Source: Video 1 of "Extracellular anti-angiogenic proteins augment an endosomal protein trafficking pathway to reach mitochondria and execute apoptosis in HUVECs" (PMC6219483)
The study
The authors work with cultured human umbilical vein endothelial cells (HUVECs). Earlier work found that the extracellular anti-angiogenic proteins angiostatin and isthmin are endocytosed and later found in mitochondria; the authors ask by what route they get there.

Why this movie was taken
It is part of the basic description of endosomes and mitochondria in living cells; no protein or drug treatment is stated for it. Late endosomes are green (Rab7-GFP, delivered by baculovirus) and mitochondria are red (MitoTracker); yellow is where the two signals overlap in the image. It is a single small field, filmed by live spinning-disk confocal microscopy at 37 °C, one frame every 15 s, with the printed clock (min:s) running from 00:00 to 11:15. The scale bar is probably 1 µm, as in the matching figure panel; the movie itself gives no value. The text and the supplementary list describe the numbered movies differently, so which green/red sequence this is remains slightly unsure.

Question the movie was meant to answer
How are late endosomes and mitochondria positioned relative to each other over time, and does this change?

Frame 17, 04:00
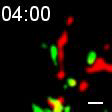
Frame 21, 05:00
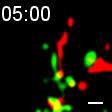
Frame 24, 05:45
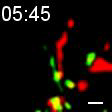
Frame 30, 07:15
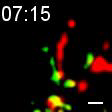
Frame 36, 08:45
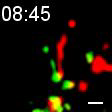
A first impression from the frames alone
Late endosome extends a thin tubule to a mitochondrial tip, shifts most of its Rab7 signal there and remains for about 7 min. Seen: a tapered tail reaches the bulb by 04:30. The upper body then slims while a Rab7 body grows at the tip by 05:45. A thin stalk persists to 11:15 and marker overlap at the tip never clears. Inference: the endosome may relocate by membrane flow through a tubule and then be held at a contact, rather than moving as a whole vesicle. The duration is long beside the 88 s neuronal average cited in the notes. Vesicles sliding in line, or Rab7 redistributing without membrane, are alternatives.

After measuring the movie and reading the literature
Endosome reaches mitochondrial tip by a thin tail
In one filmed event, a late endosome sends out a thin tail to the end of a mitochondrion and most of its green label is then found there for seven minutes, but the film cannot show that membrane flowed along the tail or that the endosome was held in place.

What the film cannot answer comes first. Whether membrane flowed through the tail, and whether a contact holds the endosome, are untested: there is no contact reporter, cargo or second membrane marker, and frames are 15 s apart. My own tethering test failed its positive controls and is withdrawn. Everything below is one event in one cell, seen in 0 of 2 other movies.

The observation is real. A late endosome beside a long mitochondrion lengthens and tapers downward. At 04:15 (frame 18) a faint strand with a bead reaches the mitochondrion's bulbous tip. From 04:30 a link is measured in 28 of 28 frames; a green body builds at the tip and the upper body thins to a stalk. Mean green falls above from 17.9k to 6.9k and rises at the tip from 0.2k to 17.0k. Overlap with the bulb lasts 29 of 29 frames, to the end. The centroids stay 0.26 µm apart, so the endosome sits beside the bulb.

Several measurements speak against a simple transfer. Summed green rises by about half, and by about 40% when clipping is modelled, roughly. The step is abrupt, between frames 18 and 19, with no loss above in the direct sum. Only frames 19-24 look balanced. The strand also runs on past the bulb, towards a neighbouring endosome and briefly the lower cluster. The neighbour does not lose signal, and another endosome brightens at the same step, so a focus change is possible.

The long stay is not special. The right-hand endosome touches a mitochondrion in 46 of 46 frames, although the isolated green spot does so in 0 of 38. The 88 s neuronal value is an average minimum from 3-5 min films, and a 13 min lysosome-mitochondrion transfer is published.

The source paper shows this very endosome in Fig. 2c with an arrow to the tip, the stalk visible, and reports only direct contact. Fig. S2F, G shows lipid tails on mitochondria with Rab7 confined to the vesicle. The nearest paper for the tubule, PMC10203878, describes late-endosomal tubules on microtubules and proposes delivery to mitochondria. What remains new is the order, tubule first and bulk after, at a mitochondrial tip.

I judge this a late endosome stretching along a track and parking near a mitochondrial tip (about 0.5), perhaps with membrane or focus adding signal (0.35). The full reading of docking, flow and tethering is not excluded (about 0.1).

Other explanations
1. Extra late-endosomal membrane joins (neighbour, bottom cluster, or from out of focus). FOR: total rises even after modelling clipping; sudden gain at frame 19; strand towards the neighbour in frames 19-29. AGAINST: the neighbour gains (6.2k to 8.0k) instead of losing; the cluster's fall from 42k to 28k (frames 21-24) is within its usual 22-50k swings. The right-hand endosome brightens at frame 19 too (16.4k to 25.2k), so focus or brightness change is possible. Probability 0.35; it can combine with stretching. 
2. Tubule docks on the mitochondrion, membrane flows through it, contact holds it (first reader). FOR: order of events, near-balance in frames 19-24, 29 of 29 frames in contact. AGAINST: strand runs past the bulb; total not conserved; staying is common here: the right-hand endosome touches an outside mitochondrion in 46 of 46 frames. The neighbour is within 0.2 µm of one in 27 of 46 and the isolated green spot in 0 of 38, so not every object stays. The tethering test (tip body versus bulb steps, y r -0.22, x r 0.29) cannot be used: its positive controls failed (two parts of the same mitochondrion y r 0.02, x r 0.50; stalk and tip of the same endosome y r -0.68, x r -0.25). Probability 0.1. 
3. Display or compression artefact: overlap at 2-4 px is unreliable, but the strand and shift are far above noise and appear in Fig. 2c. Below 0.03 for the movement. 
4. Bleed-through: rejected; red in bright upper-body pixels is 9-16 and the bulb was red before green arrived.

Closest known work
PMC6219483 (opened): same event in Fig. 2c; tubule not described. 
PMC10203878 (passages opened): nearest for the tubule. Late endosomes/lysosomes in COS-7 cells project long, dynamic, microtubule-dependent tubules with a lumen (StARD9, NPC1), contacting ER; the authors propose delivery to ER and mitochondria. Differs: no tubule reaching a mitochondrial tip, followed by the bulk, in the passages read. 
PMC5670236 (opened): lysosomes and mitochondria in U2OS, including a 13 min transfer through a thin intermediate; there the thin part is mitochondrial. 
PMC7985376 (opened): neuronal contacts average 88.07 ± 5.05 s, an average minimum from 3-5 min films; not a fair yardstick for this 7 min. 
PMC7371716 (passages opened): Rab7 late endosomes with ER and mitochondria in three-way contacts; no tubule route in the passages read. 
PMC12459091 (abstract only): motor-driven lysosomal tubules. 
Left as new: only the order (tubule first, bulk after, at a mitochondrial tip), in one event.

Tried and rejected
Repeated frames: none. Drift: bulb moves about 1-2 px over the film. First integration windows included neighbours; replaced. Clipping as the sole reason for non-conservation: my first report allowed it; a clip-aware fit does not support it, though the fit is rough. Tethering by step correlation: withdrawn, positive controls failed. Lower-right endosome as donor: no loss of signal. Bleed-through: rejected. 'All endosomes here stay near mitochondria': narrowed by counts, as the isolated spot never does (0 of 38).

